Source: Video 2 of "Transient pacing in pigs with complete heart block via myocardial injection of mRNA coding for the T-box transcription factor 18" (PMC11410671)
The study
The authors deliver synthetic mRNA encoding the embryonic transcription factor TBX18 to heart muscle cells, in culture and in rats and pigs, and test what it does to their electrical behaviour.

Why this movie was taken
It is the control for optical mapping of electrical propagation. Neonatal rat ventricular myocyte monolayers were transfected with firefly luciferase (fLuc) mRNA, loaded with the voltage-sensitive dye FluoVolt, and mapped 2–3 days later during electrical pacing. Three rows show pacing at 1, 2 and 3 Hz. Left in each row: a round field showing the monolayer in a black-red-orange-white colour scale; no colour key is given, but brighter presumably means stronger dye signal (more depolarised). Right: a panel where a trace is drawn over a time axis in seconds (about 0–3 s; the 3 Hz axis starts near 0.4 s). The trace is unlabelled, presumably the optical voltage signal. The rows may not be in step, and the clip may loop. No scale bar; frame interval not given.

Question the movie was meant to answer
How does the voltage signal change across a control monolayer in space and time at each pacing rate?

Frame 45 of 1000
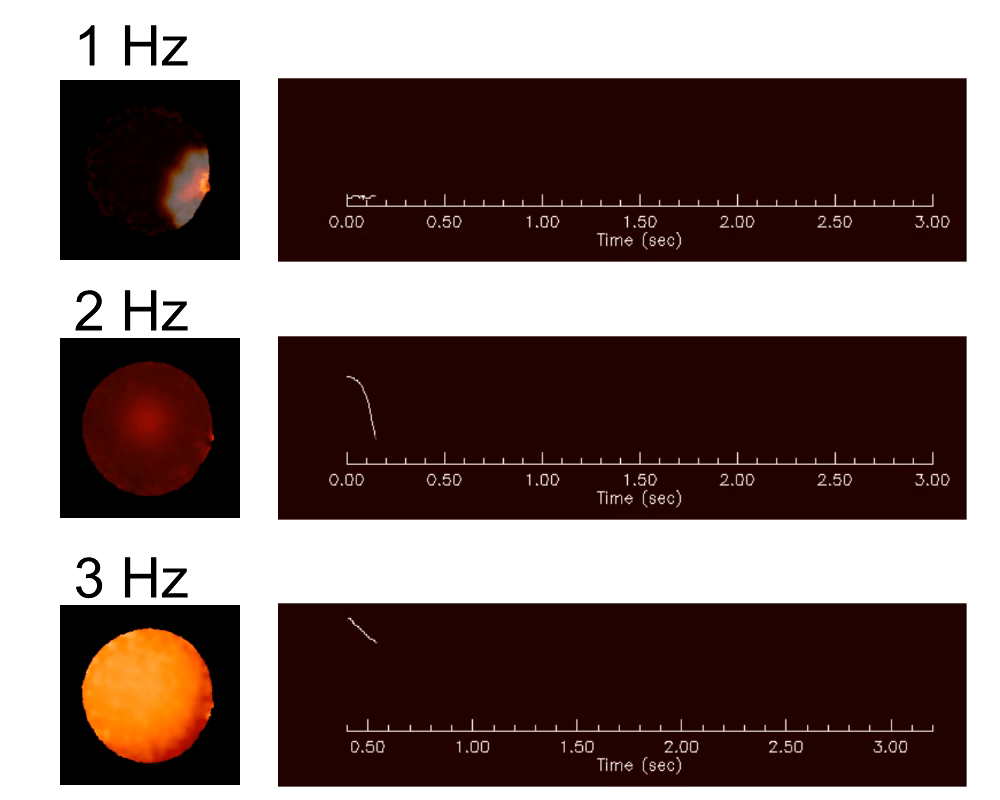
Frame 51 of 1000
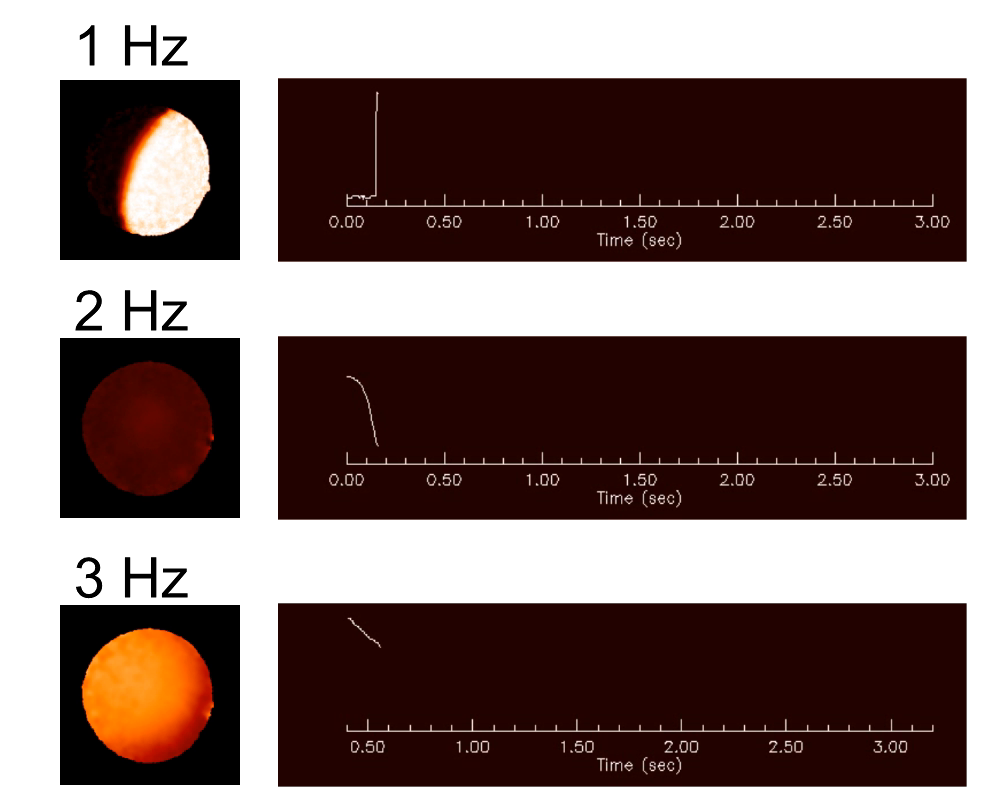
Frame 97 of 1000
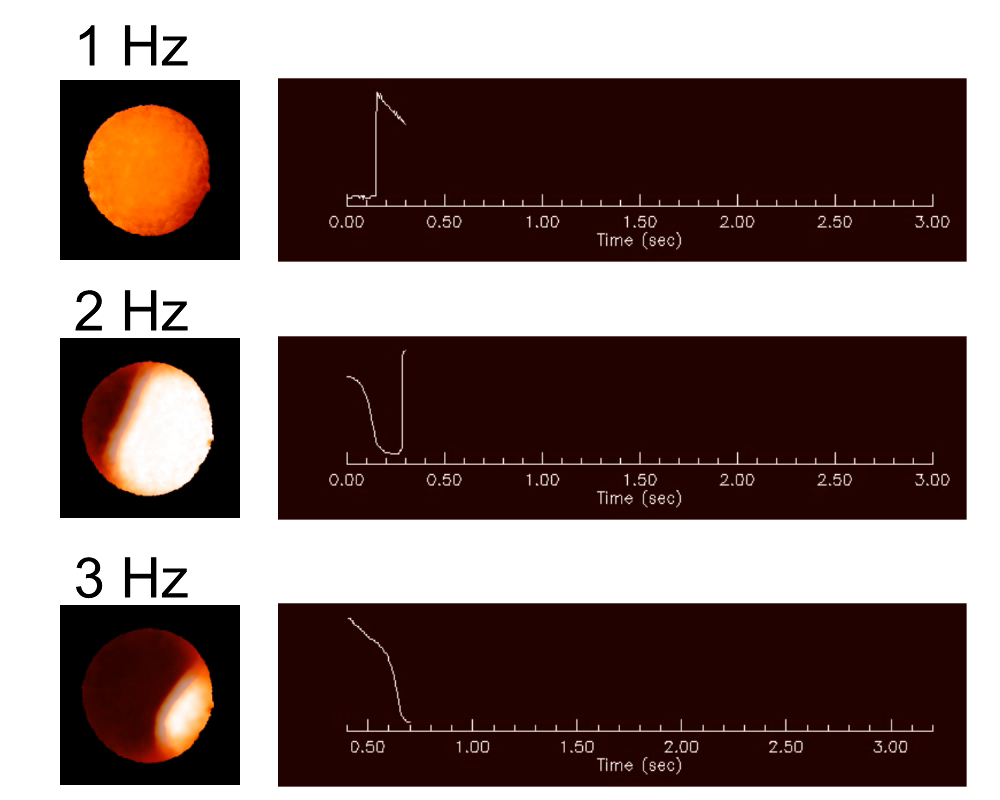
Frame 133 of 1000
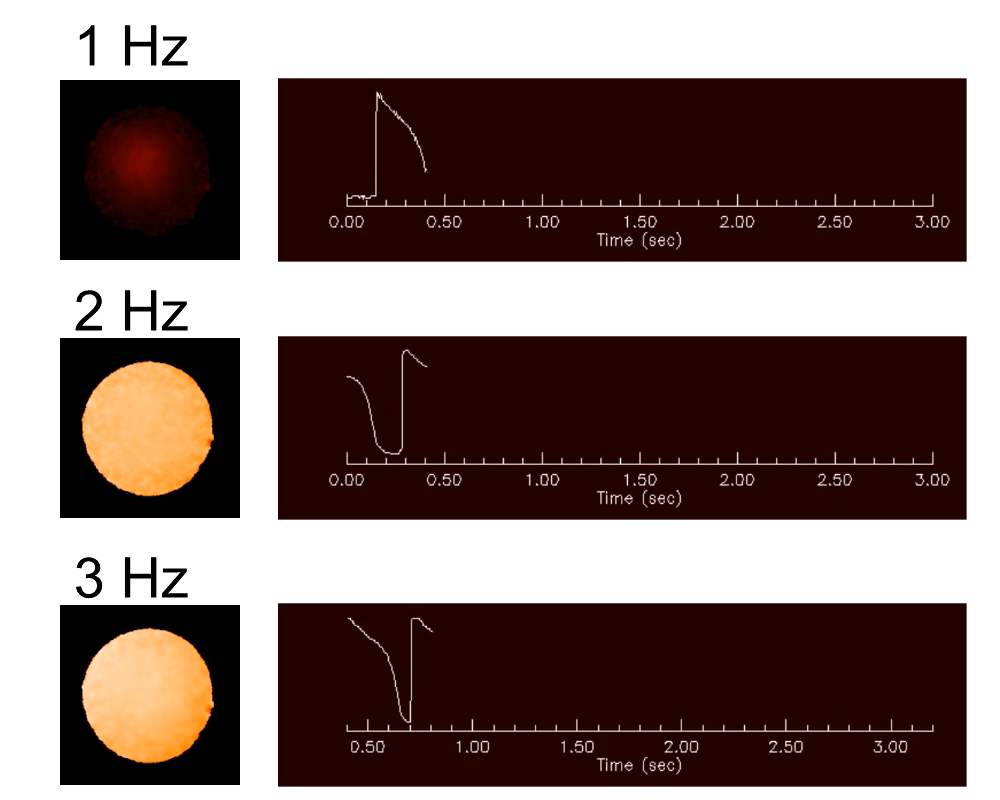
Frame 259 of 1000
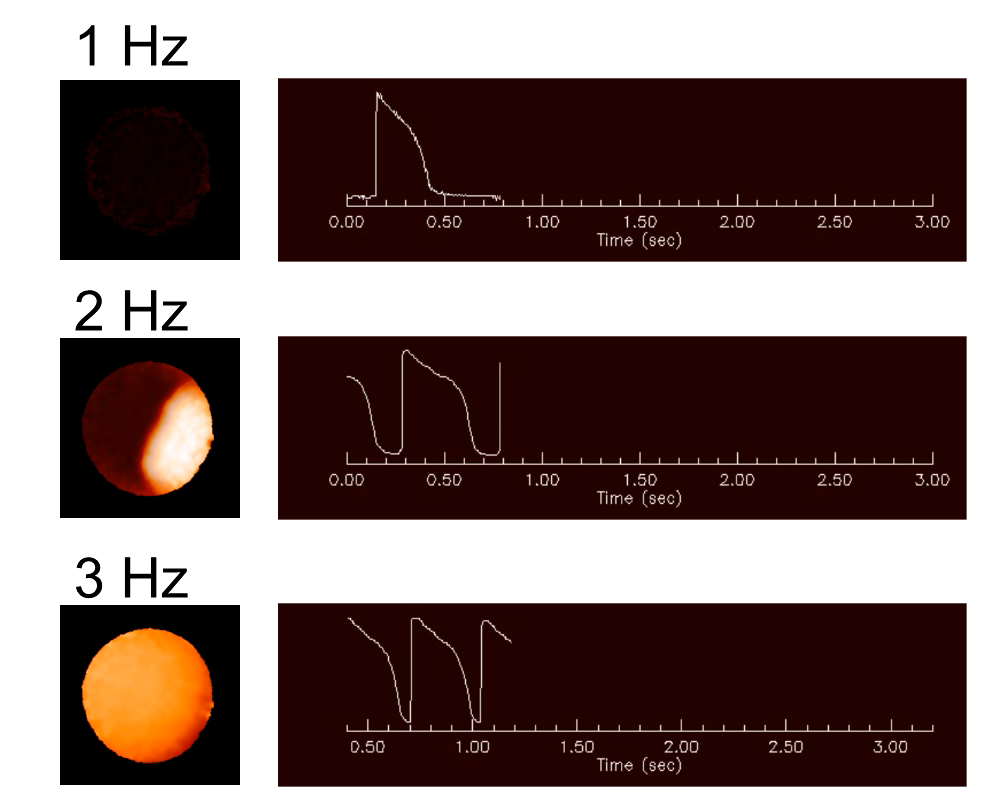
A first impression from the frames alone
Repolarisation closes like an iris onto one off-centre patch on every beat, although activation crosses from one side. Seen: fronts start at one margin, but recovery starts at the paced margin, spreads round the whole rim and ends near the centre at 1 Hz (115, 133, 457, 799), 2 Hz (29, 200, 371, 535, 685, 856) and 3 Hz (172, 286, 400, 514, 742). The far rim fires late yet recovers before the centre, so activation delay alone cannot produce the pattern. Earlier notes put inward recovery at about 80-110 ms, against 33-49 ms for a crossing. Inference: action potentials are shorter at the rim. Possible causes are lower density, injury, fibroblasts or altered ion channels at the edge, reduced electrotonic load on cells at a boundary, or a temperature or perfusion gradient. Simple light mixing should give the rim intermediate timing, not the earliest recovery, but contraction or per-pixel scaling could still contribute. If real, the gradient is a built-in refractory dispersion in a preparation usually treated as uniform.

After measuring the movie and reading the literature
Heart-cell sheets recover from rim to centre
In the two filmed sheets of cultured rat heart muscle, the optical pulse lasts about 20–50% longer in the middle than at the rim, and at fast pacing the next wave is slower in that middle zone; the cause was not tested.

What could not be tested comes first. There is no contraction-blocked, rotated or re-paced dish, and only one dish per condition. The pattern is measured; its cause is not.

A sheet of alike cells paced from one edge should recover roughly in firing order. The control dish does not. The wave crosses in 30–46 ms, but recovery starts at the paced side, runs round the rim and ends slightly off centre in 15 of 15 beats. The far rim fires 18–23 ms after the centre and recovers 29–61 ms before it.

Per-pixel maps explain this. Optical action potential duration falls smoothly from centre to rim: 266 to 202 ms at 1 Hz, 353 to 272 at 2 Hz, 281 to 228 at 3 Hz. It follows radius, not activation, and spans the whole radius, so a thin damaged edge is unlikely. The difference emerges after about 100 ms.

The TBX18 dish shows no iris: 16 of 16 beats end in the left outer zone. Its duration map is nevertheless concentric: 211/154, 223/150, 222/148 ms. Centre exceeds rim in 28 of 28 complete beats across both dishes. Slower crossing hides the gradient as a sweep.

Is it electrical? Motion can distort recovery, but late motion should not alter front speed. At 3 Hz the front was slower in the centre than in the annulus in 7 of 7 fLuc beats (1.30) and 8 of 8 TBX18 beats (1.18); at 1 Hz it was not (1.03, 0.95). Other criteria gave 1.15–1.26 at 3 Hz. A synthetic sheet with uniform speed and the same duration gradient gave 0.98–1.01, so filter smearing does not make the slowing in that model. This fits a long central action potential leaving too little rest.

One measurement goes against it: the upstroke is not slower centrally at 3 Hz (7.2 vs 9.3 ms outer in fLuc, 10.8 vs 11.4 in TBX18), although sampling is coarse. The fLuc duration is also oddly longest at 2 Hz. I put a real electrical gradient at about 75%. Culture density, centred illumination and chamber temperature remain open as sources.

In the figures and supplements viewed, the paper plots activation and velocity only. The nearest paper opened, PMC4829862, shows alternating duration islands in rat monolayers; a fixed radial gradient was not found in my searches. It is a new instance of known heterogeneity, useful as a caution for monolayer mapping.

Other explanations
First, whether the gradient is electrical:
A. Contraction artefact as main cause, about 17%. FOR: no uncoupler mentioned, late onset, motion distorts APD maps (PMC10952556). AGAINST: same pattern in both dishes despite two-fold different crossing time; prompt return to baseline; rate-dependent front slowing.
B. Scaling, smoothing or light mixing as main cause, about 8%. FOR: near-uniform range suggests pixel normalisation. AGAINST: scaling does not change the time to a fraction of a pixel's own amplitude; gradient spans the radius.
C. Real electrical gradient, about 75%.
Second, its source if real (untested; shares of C):
1. Culture gradient (density, non-myocytes), about 45%. FOR: about 30% non-myocytes; density alters Kir2.1 and electrophysiology in human cells (PMC7789971). AGAINST: no density map.
2. Centred illumination or dye effect, about 30%. FOR: concentric with the camera. AGAINST, weak: diastolic noise is not lower centrally (1.33 vs 0.84 fLuc, 0.89 vs 0.94 TBX18).
3. Warm rim, cool centre, about 20%. FOR: heated chamber. AGAINST: no central slowing at 1 Hz; no significant APD change from 28 to 37 °C in patched neonatal rat myocytes, wide error (PMC11885515).
4. Boundary electrotonic effect or edge injury alone, about 5%. These should act over about a millimetre (general knowledge), while the gradient spans the radius. Activation-sequence modulation predicts longest APD at the pacing site (PMC3792354); not seen.

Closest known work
Nearest: PMC4829862 (opened at passages). Same: neonatal rat monolayers, APD maps, spatial APD differences. Differs: islands alternate from beat to beat at low conduction velocity; here the pattern is fixed, concentric and non-alternating. Left as new: the fixed centre-long gradient in two dishes and its co-location with slower fronts at 3 Hz.
PMC3792354 (opened at passages): activation sequence shapes APD in rat hearts; here APD follows radius.
PMC7789971 (passages): density changes electrophysiology between wells, human cells; not a within-well map.
PMC11885515 (passages): single neonatal rat cells, no spatial map.
PMC5570338 (passages): FluoVolt, no uncoupler, human monolayers with relatively homogeneous APD before drug; a counter-example in a smaller well and another species.
PMC10952556 (passages): motion artefacts in APD maps.
PMC10240081, PMC5431527: neonatal rat monolayers, no radial gradient in passages returned. PMC9332902: dye phototoxicity in general.

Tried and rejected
Activation delay as cause of the fLuc pattern: rejected. Narrow rim band: rejected by the profile. Tail smearing as cause of central slowing: a uniform-speed model gave no slowing. Camera- versus dish-fixed: inseparable, centroids differ by about 2 px. Brighter centre by noise: not found, weak test. Slower central upstroke: not found, goes against the restitution reading. The 160-level result in a check was invalid (pixels without a crossing) and was repaired in a check. The TBX18 3 Hz regression in a check failed and is not used. Frames after about 920 were excluded because the 3 Hz row restarts near 941. Absolute velocity not claimed: no scale bar in the movie.

